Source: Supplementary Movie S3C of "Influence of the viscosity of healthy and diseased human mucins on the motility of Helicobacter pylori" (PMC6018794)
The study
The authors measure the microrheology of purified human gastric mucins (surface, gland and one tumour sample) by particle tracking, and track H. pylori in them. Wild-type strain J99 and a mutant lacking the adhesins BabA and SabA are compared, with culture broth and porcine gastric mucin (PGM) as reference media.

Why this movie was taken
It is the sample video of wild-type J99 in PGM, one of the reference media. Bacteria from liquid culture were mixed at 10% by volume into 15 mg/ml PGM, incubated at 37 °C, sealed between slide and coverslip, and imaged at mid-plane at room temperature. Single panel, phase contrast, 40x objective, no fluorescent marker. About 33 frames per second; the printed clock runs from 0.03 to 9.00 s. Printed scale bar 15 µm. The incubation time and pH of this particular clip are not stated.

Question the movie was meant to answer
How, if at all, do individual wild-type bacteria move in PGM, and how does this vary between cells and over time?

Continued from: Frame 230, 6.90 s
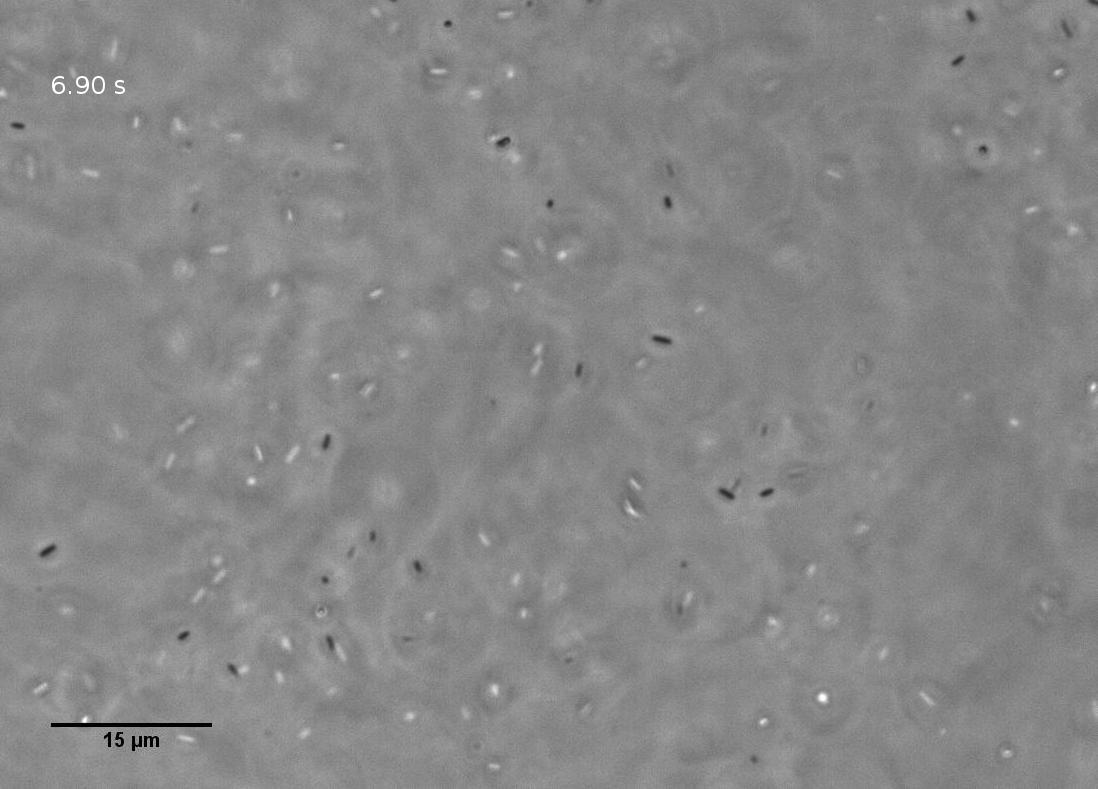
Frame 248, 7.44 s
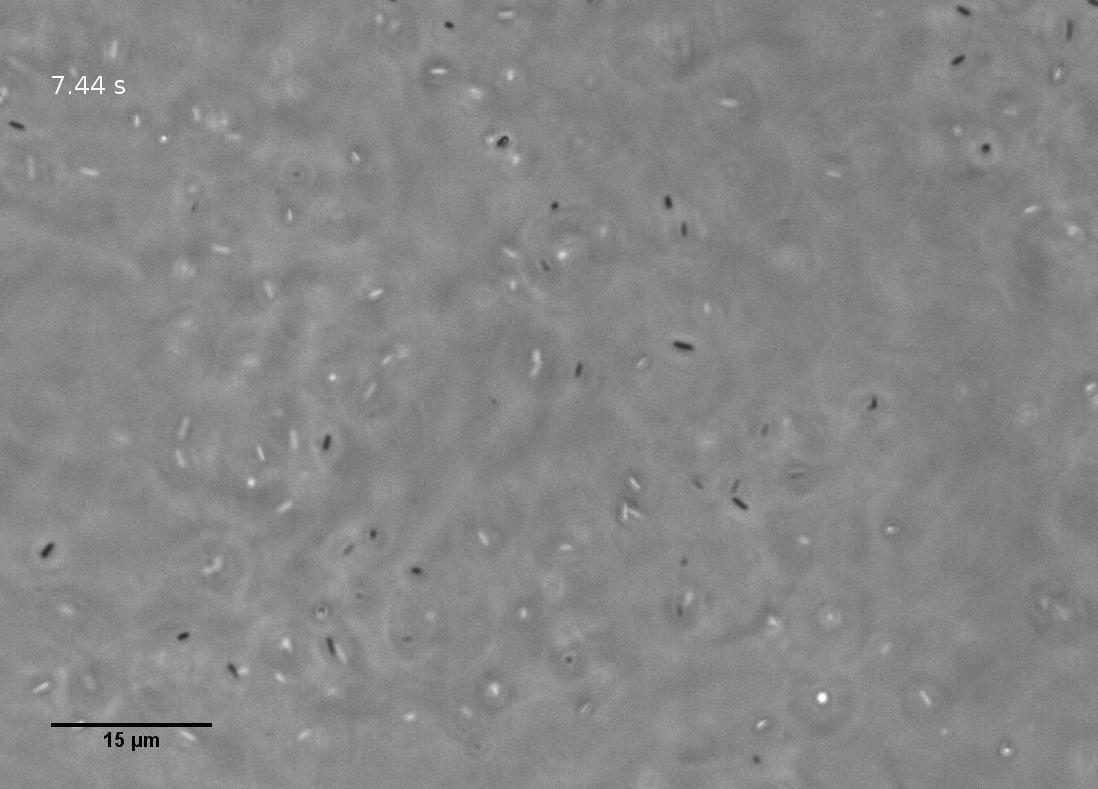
Flagellar drive restarts in one cell and fades in another. Right of centre, a dark rod lying beside a stopped one holds still until about 6.99 s, then accelerates toward it from roughly 9 to 19 µm/s. The two overlap near 7.26 s; then one rod leaves along the same line, dimming, while the other settles about 1.5 µm from the stopped cell's place. The swimmer may have displaced its neighbour in passing, directly or through fluid and mucin, or it stopped while the resting cell set off; the overlap hides identities.

Farther up, a rod sharpens as it swims past a still dark cell at about 13 µm/s, then nearly stops after 7.26 s while still sharp. Reduced thrust or local trapping explains that better than motion in depth. The large dark rod near the centre keeps only about 4 µm/s, its axis tilting and returning as if wobbling.

Lower left-centre, a dark rod turns about 45° without travelling, through torque or diffusion. Many others hold position.

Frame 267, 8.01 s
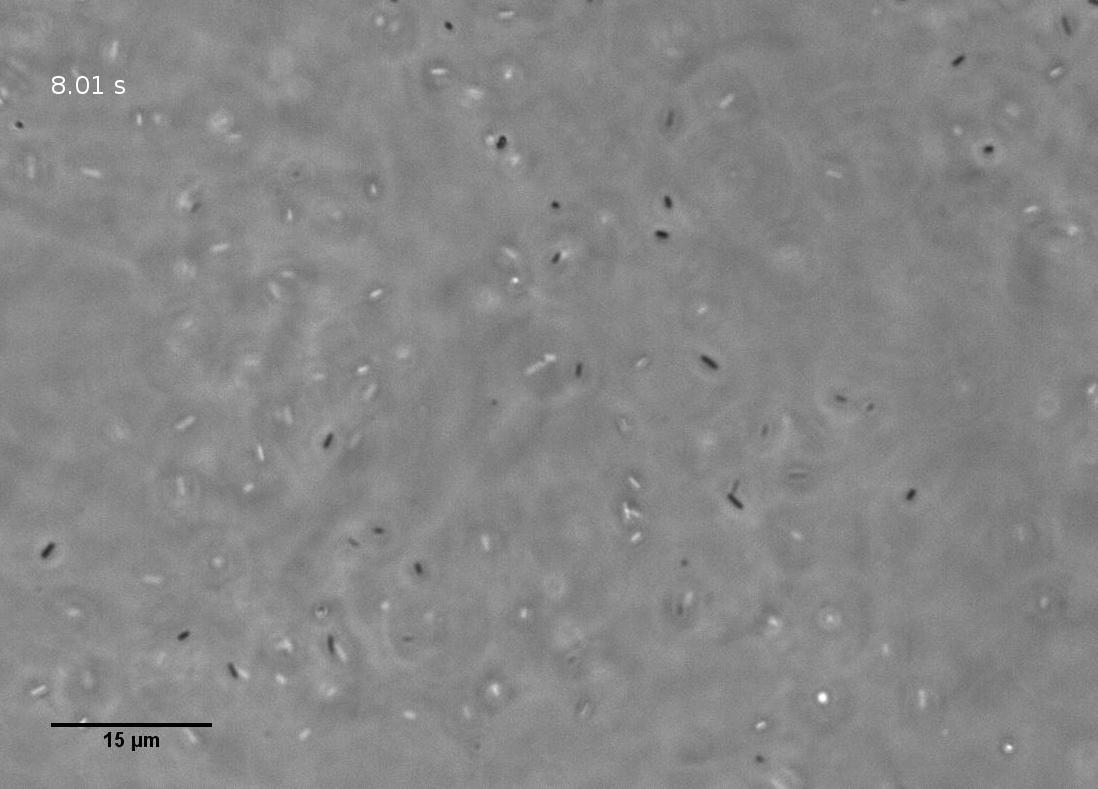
Flagellar drive restarts in one paused cell only after it has turned. The dark rod near the top centre that stopped near 7.26 s stays put until about 7.62 s, swings through more than 60° in place by 7.83 s, then leaves along its new axis at about 8 µm/s. Its still neighbour does not move. A change in motor drive probably reoriented it, although local mucin could have deflected it.

A dimming rod right of centre instead turns while running. It holds about 15 µm/s over some 8.5 µm as its path curves by roughly 40°, so reorientation need not interrupt thrust. Farther right, a ringed, end-on cell swims about 3.8 µm into focus as a dark rod, and above it two overlapping cells separate as one leaves at about 12 µm/s, then slows.

The large dark rod near the centre keeps only 5 µm/s. Near it, a bent bright form, perhaps two cells, swings without travelling. Many others hold position.

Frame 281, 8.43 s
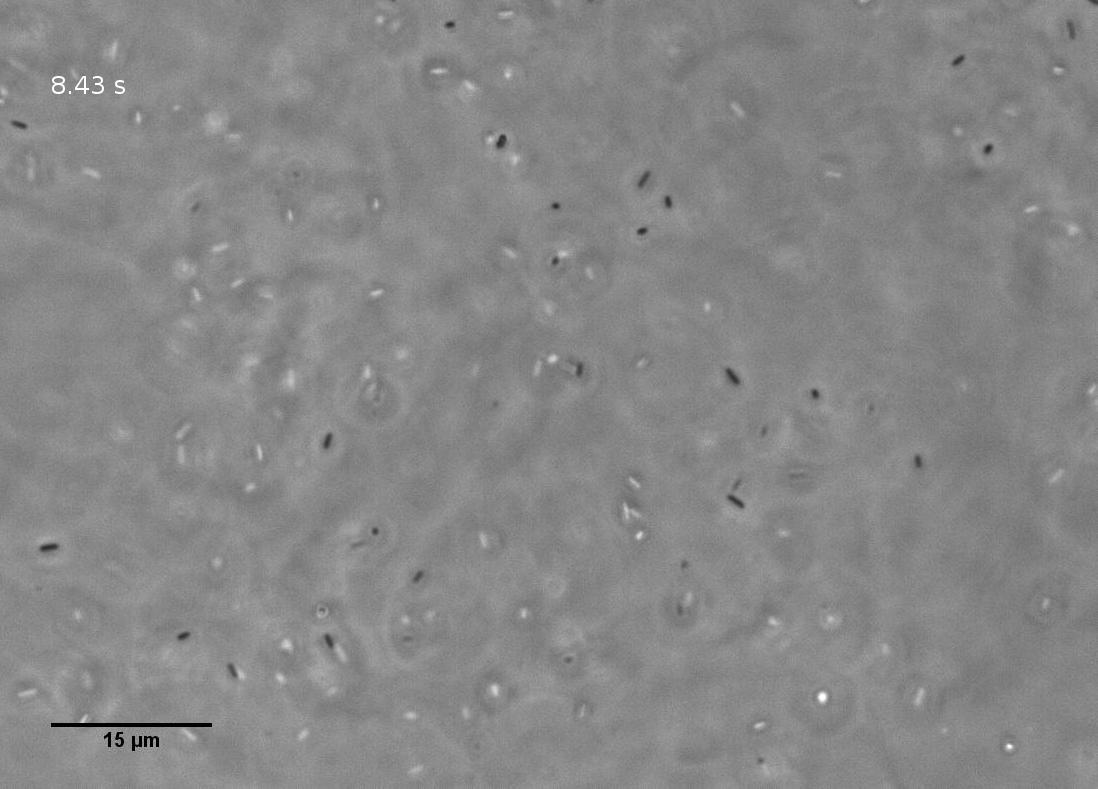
Flagellar drive carries one bacterium to a sharp stop and probably into reversal. Near the top centre, a rod sharpens while running about 6.7 µm at a steady 18 µm/s, then slips back some 0.8 µm by 8.43 s without turning its body. Motor switching would explain this, but so short a retreat could also be mucin recoil. The rod that had just restarted below it instead slows from roughly 6 to 2 µm/s as it foreshortens, so motion in depth may hide some of its travel.

Propulsion switches on nearby. A bright end-on cell holds still until about 8.16 s, tips into a rod, then leaves at roughly 20 µm/s, so it may have been driving or tethered along the optical axis. Another rod swims about 7 µm at 17 µm/s until it overlaps a still dark cell, which does not move. The bent bright form beside it now separates into two cells.

Lower left-centre, a rod turns by roughly a right angle in place; torque or diffusion could do this. Many others stay put.

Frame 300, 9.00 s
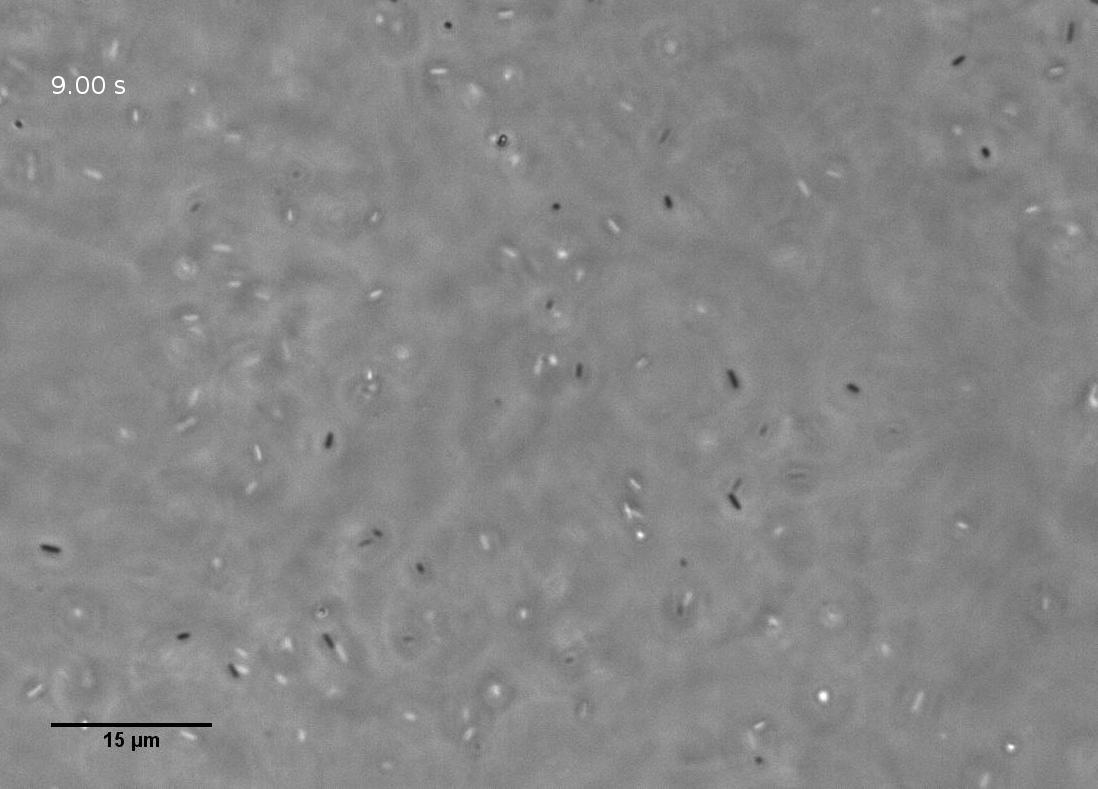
Flagellar reversal turns two more runs around as the clip ends, and drive is still highly uneven among cells. The top-centre rod that had slipped back keeps backing out along its entry path for another 4.4 µm at about 8 µm/s, less than half its speed coming in. So long a retreat is motor reversal, not mucin recoil. Farther down to the right, a dark rod that had been swimming one way at about 8 µm/s turns back near 8.43 s with its axis still roughly in line and leaves at about 15 µm/s. It then curves by some 60° as it changes from dark to bright, so it is also moving in depth. One cell is thus slower after switching and the other faster, as expected if pulling and pushing differ.

Upper right of centre, a bright rod runs about 9.7 µm at a steady 17 µm/s. Another dark rod right of centre, its axis swinging widely, changes heading by about 110° near 8.73 s, then leaves at 12 µm/s; motor switching or local mucin could cause this. Near the centre, the rod that overlapped a still dark cell departs on a new heading at about 10 µm/s, so any hold was brief.

Many neighbours only tip or stay put. This PGM therefore permits intermittent, cell-specific swimming; separating trapping, idle motors and adhesin binding needs the mutant and mucin rheology.

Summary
*H. pylori* probably swims here by rotating its polar flagella against the drag of mucin. The flagella are unresolved, but selected cells run along their long axes in different directions at roughly 7-20 µm/s, with one burst near 26 µm/s, which argues against flow and Brownian drift. Runs appear by 0.42 s and continue to 9.00 s. Drive is intermittent: cells start from rest (0.93, 3.87 and 8.16 s), stop while in focus (1.50 and 7.26 s) and turn before leaving (1.29-1.65 and 7.62-8.01 s). Reversal is a regular part of the swimming. Rods back up without turning around near 0.8, 1.05, 1.65, 1.80, 2.85, 3.27, 3.5, 4.5, 5.6 and 8.4 s, and probably at 3.45 s out of focus. Some cells reverse two or three times, which motor switching explains best. A rod rocking beside a bright group escapes after 2.82 s, so that hold was temporary. Meanwhile many neighbours tip, rotate or hold position; several sit within about 0.2 µm of the same place at 0.03 and 9.00 s. The mucin therefore permits fast swimming without all cells travelling, and the population shows no obvious trend.

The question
Partly answered. Some wild-type cells swim in PGM, with runs, stops, turns and reversals, while most barely travel. At any moment only about one tracked cell in ten moves faster than 4 µm/s, a rough figure because defocus and depth motion hide travel. Other work counts 20-25% motile J99 in PGM at pH 4.5-6 [PMC10673263]. Individual cells change state within tenths of a second, so the variation is both between cells and over time. The still cells are not simply swimmers with idle motors in a thin liquid: long-tracked cells here shift by a median of about 0.2 µm in 3 s, against about 0.8 µm in the companion broth clip, so PGM greatly restrains them. High local viscosity, trapping or binding could do that. The companion PGM clip of the BabA/SabA mutant shows the same median shift and a similar moving share (about 8%), so these two adhesins are not needed for cells to stay put. These are single clips, and this one cannot say whether a given wild-type cell is idle, trapped or bound.

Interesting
First, reversing cells seem to have a slow and a fast direction. The upper-right rod goes from about 20 to 8 and back to 15-18 µm/s over two switches (3.3-4.8 s), and a rod right of centre from about 11 to 8 to 18 µm/s (3.0-3.8 s); other cells are faster after switching (1.80, 5.6 and 8.43 s) or slower (8.40 s). In other work, *H. pylori* swims about 1.5 times faster when its flagella push than when they pull [PMC7834020]. Confidence is moderate, since tilt and local mucin also matter; three-dimensional tracking with labelled flagella would test it.

Second, non-travelling cells seem to form two groups: some swing or tip on the spot, while others, including a bright pair below centre, keep nearly the same angle and place throughout. The first may be caught at one point or sit in a small pocket; the second may be bound along their length or lodged in stiffer mucin. The observation is fairly secure, the cause is not. Compare paralysed cells and embedded beads, or pull cells with optical tweezers.

Third, some cells curve by about 40-60° while still running (7.44-8.01 and 8.5-9.0 s), whereas others turn at a stop. Reorientation may therefore have two routes, motor switching and steering by mucin. Confidence is moderate; compare viscosity-matched Newtonian fluid and switching-defective mutants.

